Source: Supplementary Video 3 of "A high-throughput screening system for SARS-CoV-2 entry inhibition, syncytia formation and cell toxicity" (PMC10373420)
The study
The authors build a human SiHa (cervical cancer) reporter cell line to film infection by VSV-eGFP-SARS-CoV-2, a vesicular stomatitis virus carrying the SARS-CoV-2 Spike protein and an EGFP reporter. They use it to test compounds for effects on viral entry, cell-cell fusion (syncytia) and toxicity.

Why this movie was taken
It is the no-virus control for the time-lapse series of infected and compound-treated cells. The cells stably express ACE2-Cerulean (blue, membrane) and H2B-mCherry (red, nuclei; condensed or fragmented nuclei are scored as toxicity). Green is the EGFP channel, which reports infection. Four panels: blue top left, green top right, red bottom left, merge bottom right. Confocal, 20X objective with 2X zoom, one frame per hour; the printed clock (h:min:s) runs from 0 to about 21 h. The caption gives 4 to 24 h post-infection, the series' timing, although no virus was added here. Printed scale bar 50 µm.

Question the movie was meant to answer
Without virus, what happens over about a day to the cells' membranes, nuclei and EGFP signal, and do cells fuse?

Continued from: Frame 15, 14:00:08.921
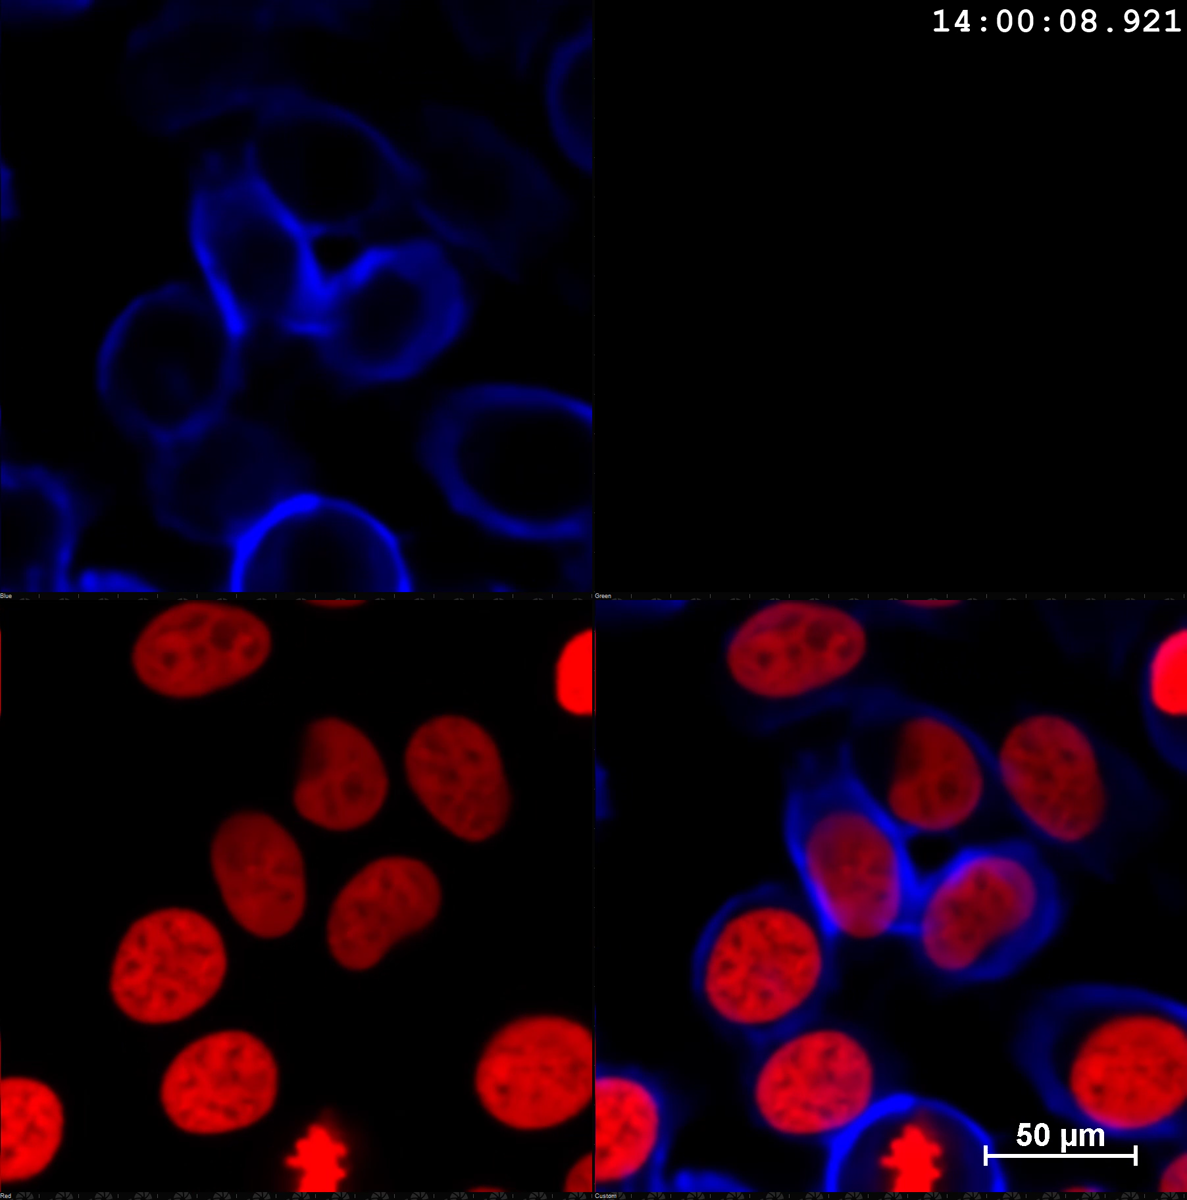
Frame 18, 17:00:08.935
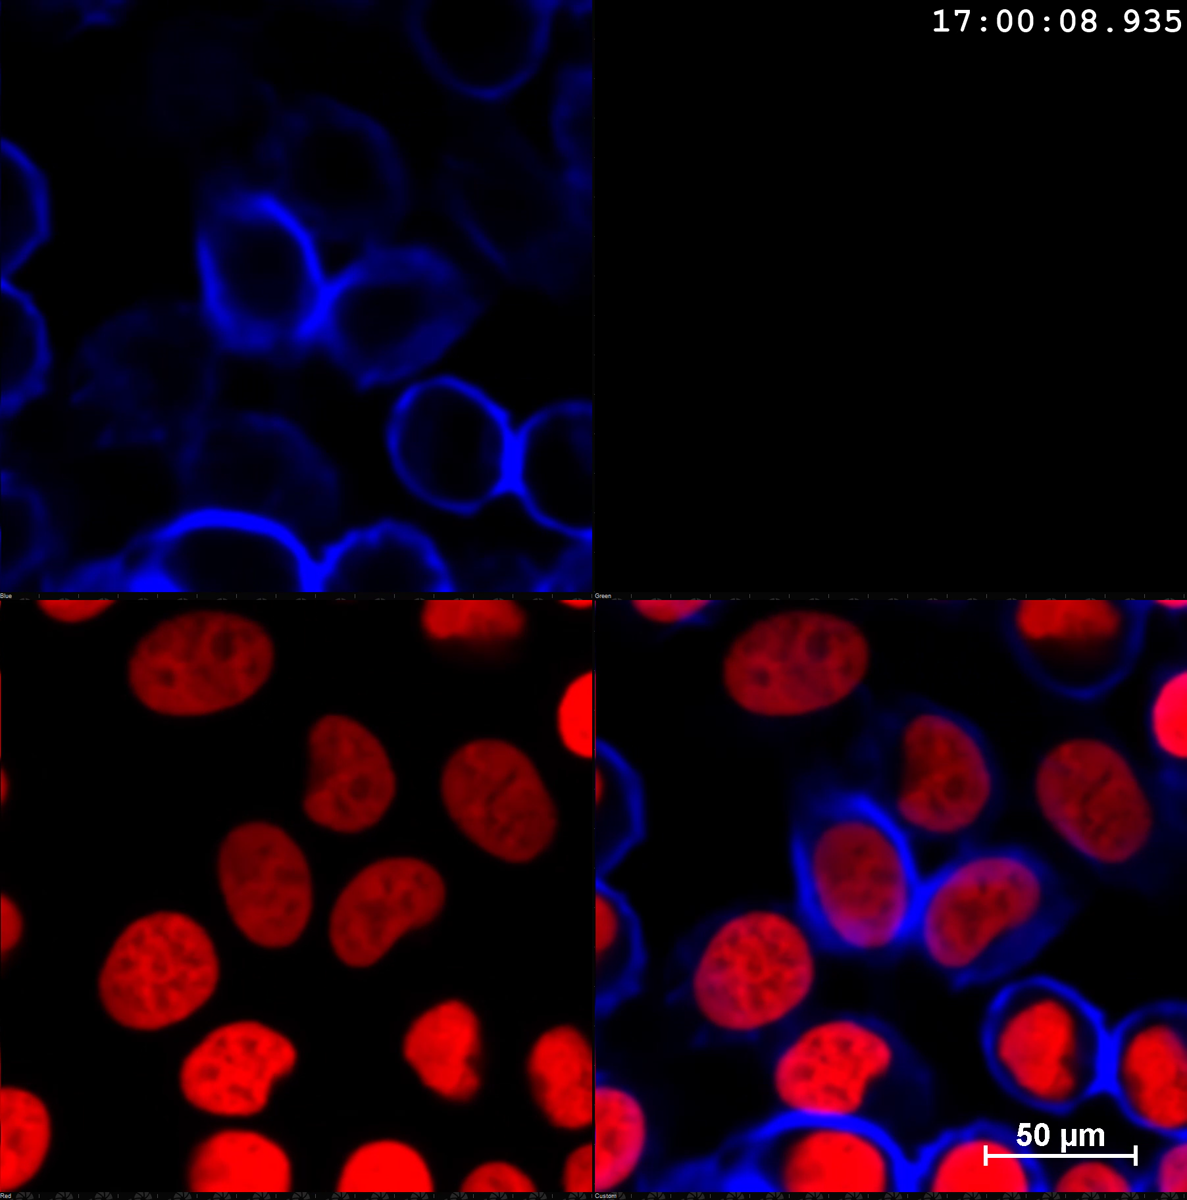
Two more uninfected cells complete division, so proliferation continues without virus. The lower-edge cell goes from its plate to two daughters within an hour; their nuclei then broaden while the bright ACE2 border between them persists. Its neighbour to the right is still in interphase at fifteen hours, rounds up with a ragged metaphase plate by sixteen, and is two daughters by seventeen. They separate across the plate's face, as spindle-driven segregation predicts, and their chromatin is still compact but smoothing. A pair of rounded cells appearing at the left edge probably also divided, largely out of view.

The visible daughter from the right-hand division has a hollow facing its sister, so notches do not always mark the centrosome side. The lower daughter of the eleven-hour division also becomes deeply notched, while its sister's ACE2 outline fades, probably through spreading or a focus change.

The middle sisters remain joined by a bright border, each with one nucleus. No fusion or fragmented chromatin appears, and EGFP remains undetectable.

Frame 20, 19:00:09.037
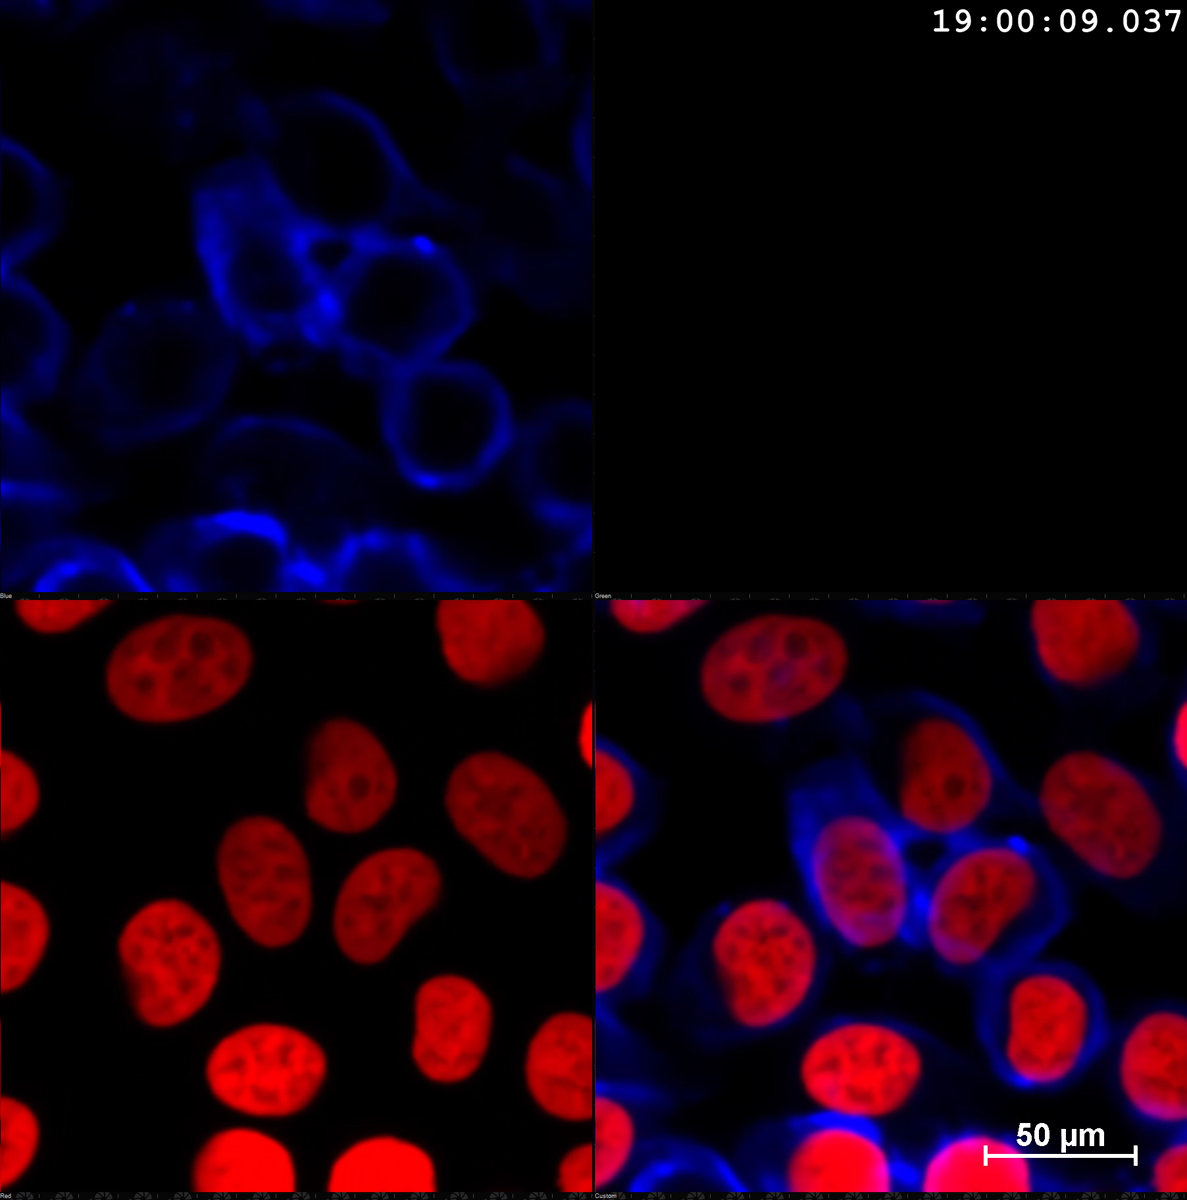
The uninfected cells spend these two hours rebuilding interphase and rearranging contacts; no new mitosis begins in view. The left daughter of the right-hand division reforms an oval nucleus with dark, probably nucleolar, gaps by eighteen hours, and its bright ACE2 border with its sister fades. By nineteen their rims can be followed separately, with weak signal between them, while this daughter touches the right-hand middle sister, as it already did at eighteen. The hollow in its nucleus was gone within an hour, so it was probably incompletely reassembled telophase chromatin and a poor counterexample to the centrosome idea. A compact, ragged nucleus at the upper edge, inside a rounded ACE2 rim, also becomes round and smooth, probably leaving mitosis.

Nuclear notches prove reversible: the lower eleven-hour daughter loses its deep notch by eighteen hours as its sister gains one, which then becomes shallower. Shifting cytoskeletal or organelle pressure, nuclear rotation or focus could explain this.

The middle sisters and their upper neighbour still border the small gap that has lain between them for hours, each keeping its own nucleus, so this three-way arrangement is stable. ACE2 dims in many cells, possibly from respreading or focus. No fusion or fragmented chromatin appears, and EGFP remains undetectable.

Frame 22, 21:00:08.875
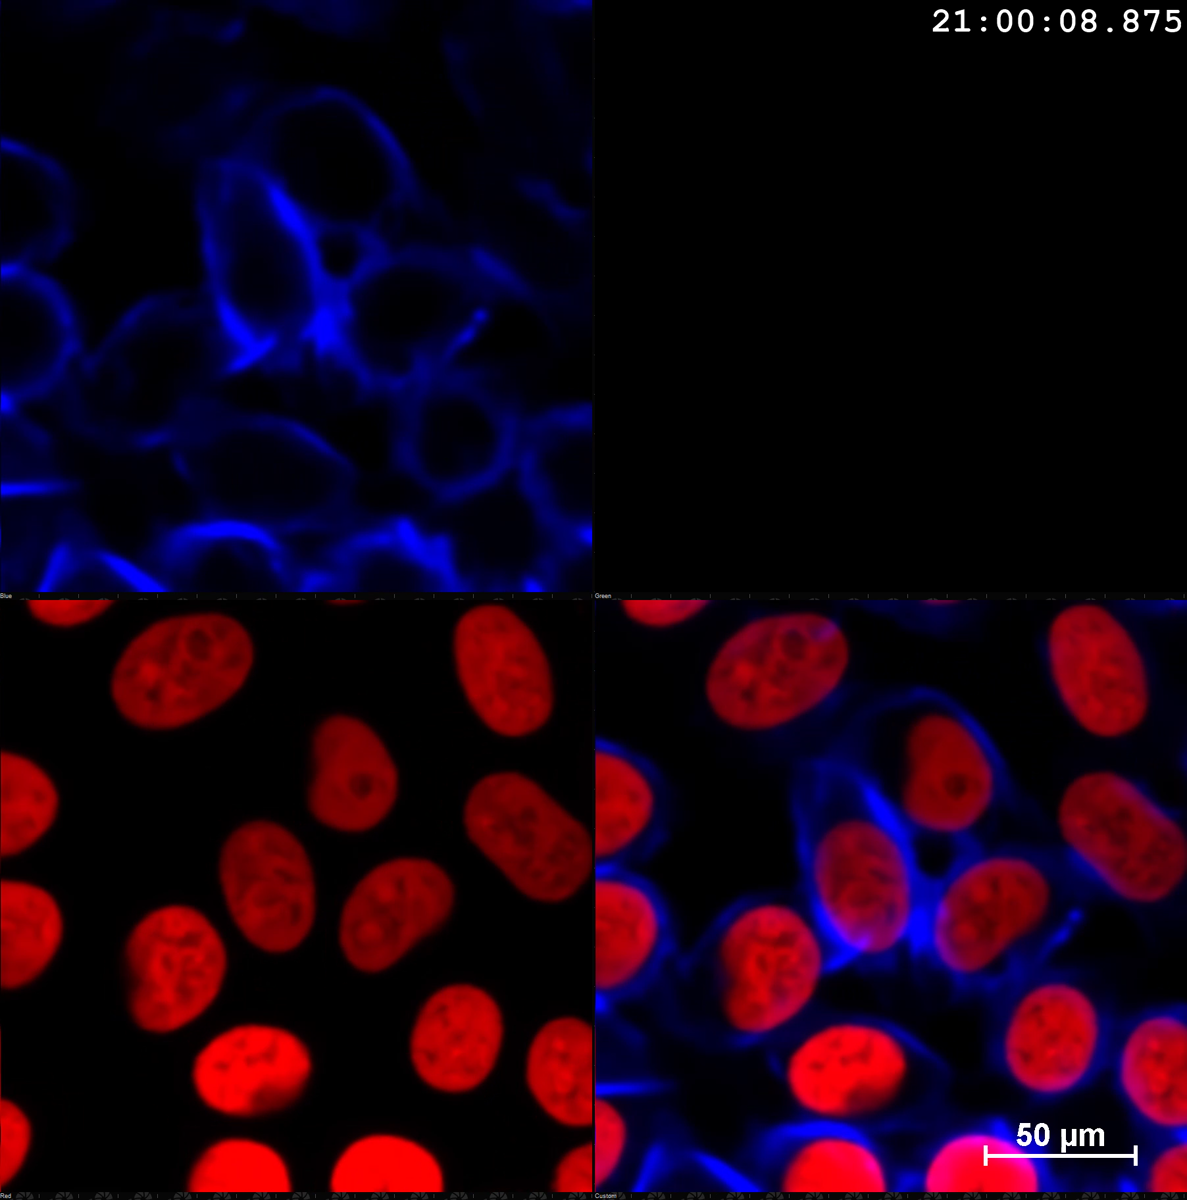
The uninfected cells end the recording in interphase, still spreading and reshaping; no new mitosis begins in view. The left daughter of the right-hand division enlarges its nucleus by about a tenth and rounds it while its tight ACE2 rim fades, fitting continued respreading; by twenty-one hours its edge and its sister's again lie side by side. The right-hand middle sister extends thin ACE2-positive edges outward, probably lamellae or membrane folds, and its sister's diffuse ACE2 sharpens into an outline within an hour. ACE2 borders brighten again in several cells, so the earlier dimming was probably cell shape or focus rather than receptor loss.

The lower eleven-hour daughter regains a nuclear notch by twenty-one hours, whereas its sister's deepens at twenty and is shallower by twenty-one, so indentation comes and goes in healthy-looking nuclei.

The middle sisters and their upper neighbour still enclose a small gap, each with its own nucleus. Over the day, these ACE2-bearing cells divided and kept close contact without visible fusion, chromatin fragmentation or detectable EGFP. In this small field, then, ACE2 and contact alone do not produce syncytia, and paired nuclei arise by division.

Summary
These SiHa cells carry ACE2-Cerulean, the receptor for Spike, and H2B-mCherry, which reports chromatin. Without virus there is no Spike to drive fusion, and the cells behave as a proliferating epithelial culture. At 0 h each has its own outline and one interphase nucleus. By 6 h the upper and middle cells have each divided. Three more cells produce daughters by 11, 15 and 17 h, and several cells at the edges of view probably divide too. In the visible divisions, chromatin condenses, separates and decondenses into smooth nuclei, mostly within an hour or two. ACE2 forms a sharp rim around rounded cells and a bright border between new daughters, then usually softens as they respread. The middle sisters' border dims and brightens repeatedly, and from about 11 h to the end they and their upper neighbour surround a small gap. At 21 h the field is more crowded, the visible nuclei are in interphase, and outlines remain separate where traceable.

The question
Without virus, the cells divide, respread and rearrange their ACE2-bearing membranes. No fusion is visible: at 6, 11 and 17 h, paired nuclei lie in separate daughters, and the middle sisters still have one nucleus each at 21 h. Chromatin condenses only in patterns that fit mitosis, without visible fragmentation. EGFP is undetectable in every frame. The study's infected, untreated series (Supplementary Video 4) shows that the readout can respond: EGFP is clear by 6 h on its clock, neighbours merge from about 8 h, and by 11 h several nuclei share one EGFP-filled cell. The contrast is therefore clear for this small field, but only partly established for the culture. Hourly sampling, one optical plane and faint ACE2 outlines could hide brief events or some contacts. The EGFP panel is fully black here, and also at the start of the infected series, so a very weak signal could be hidden by the display. Matched acquisition settings are not shown.

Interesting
First, five followed cells divide within 17 h, two of them neighbours within about an hour. The divisions are certain; synchrony is a guess, and chance or seeding history could explain it. Tracking many fields with a cell-cycle reporter would test this, and show whether daughter pairs inflate automated syncytium counts.

Second, nuclear notches form, shallow and recur in healthy-looking cells, several on the side facing away from the sister. I am fairly confident the shapes change, but less sure why. In RPE1 cells the Golgi is compact beside the centrosome in G1 and largely encircles the nucleus by G2 (PMC7290758). Deep notches soon after the first two divisions fit Golgi–centrosome crowding; the middle cell's notch shortly before prophase, and one arising about five hours after the 11 h division, fit less simply. Three-dimensional imaging with centrosome, Golgi and lamin markers, plus mild microtubule or actomyosin inhibition, would separate these from focus changes.

Third, the middle sisters keep a bright ACE2 border long after division. When it dims, ACE2 signal often appears over the left sister's nucleus, so changing cell height or focus probably explains much of the fluctuation. Lasting adhesion is plausible, but overlapping membranes could explain the brightness. Comparing ACE2 with a general membrane dye and a cadherin marker in three dimensions would test for enrichment. In the infected series a touching pair, probably sisters, ends in one syncytium with other cells; counting many such pairs would show whether sisters fuse preferentially.

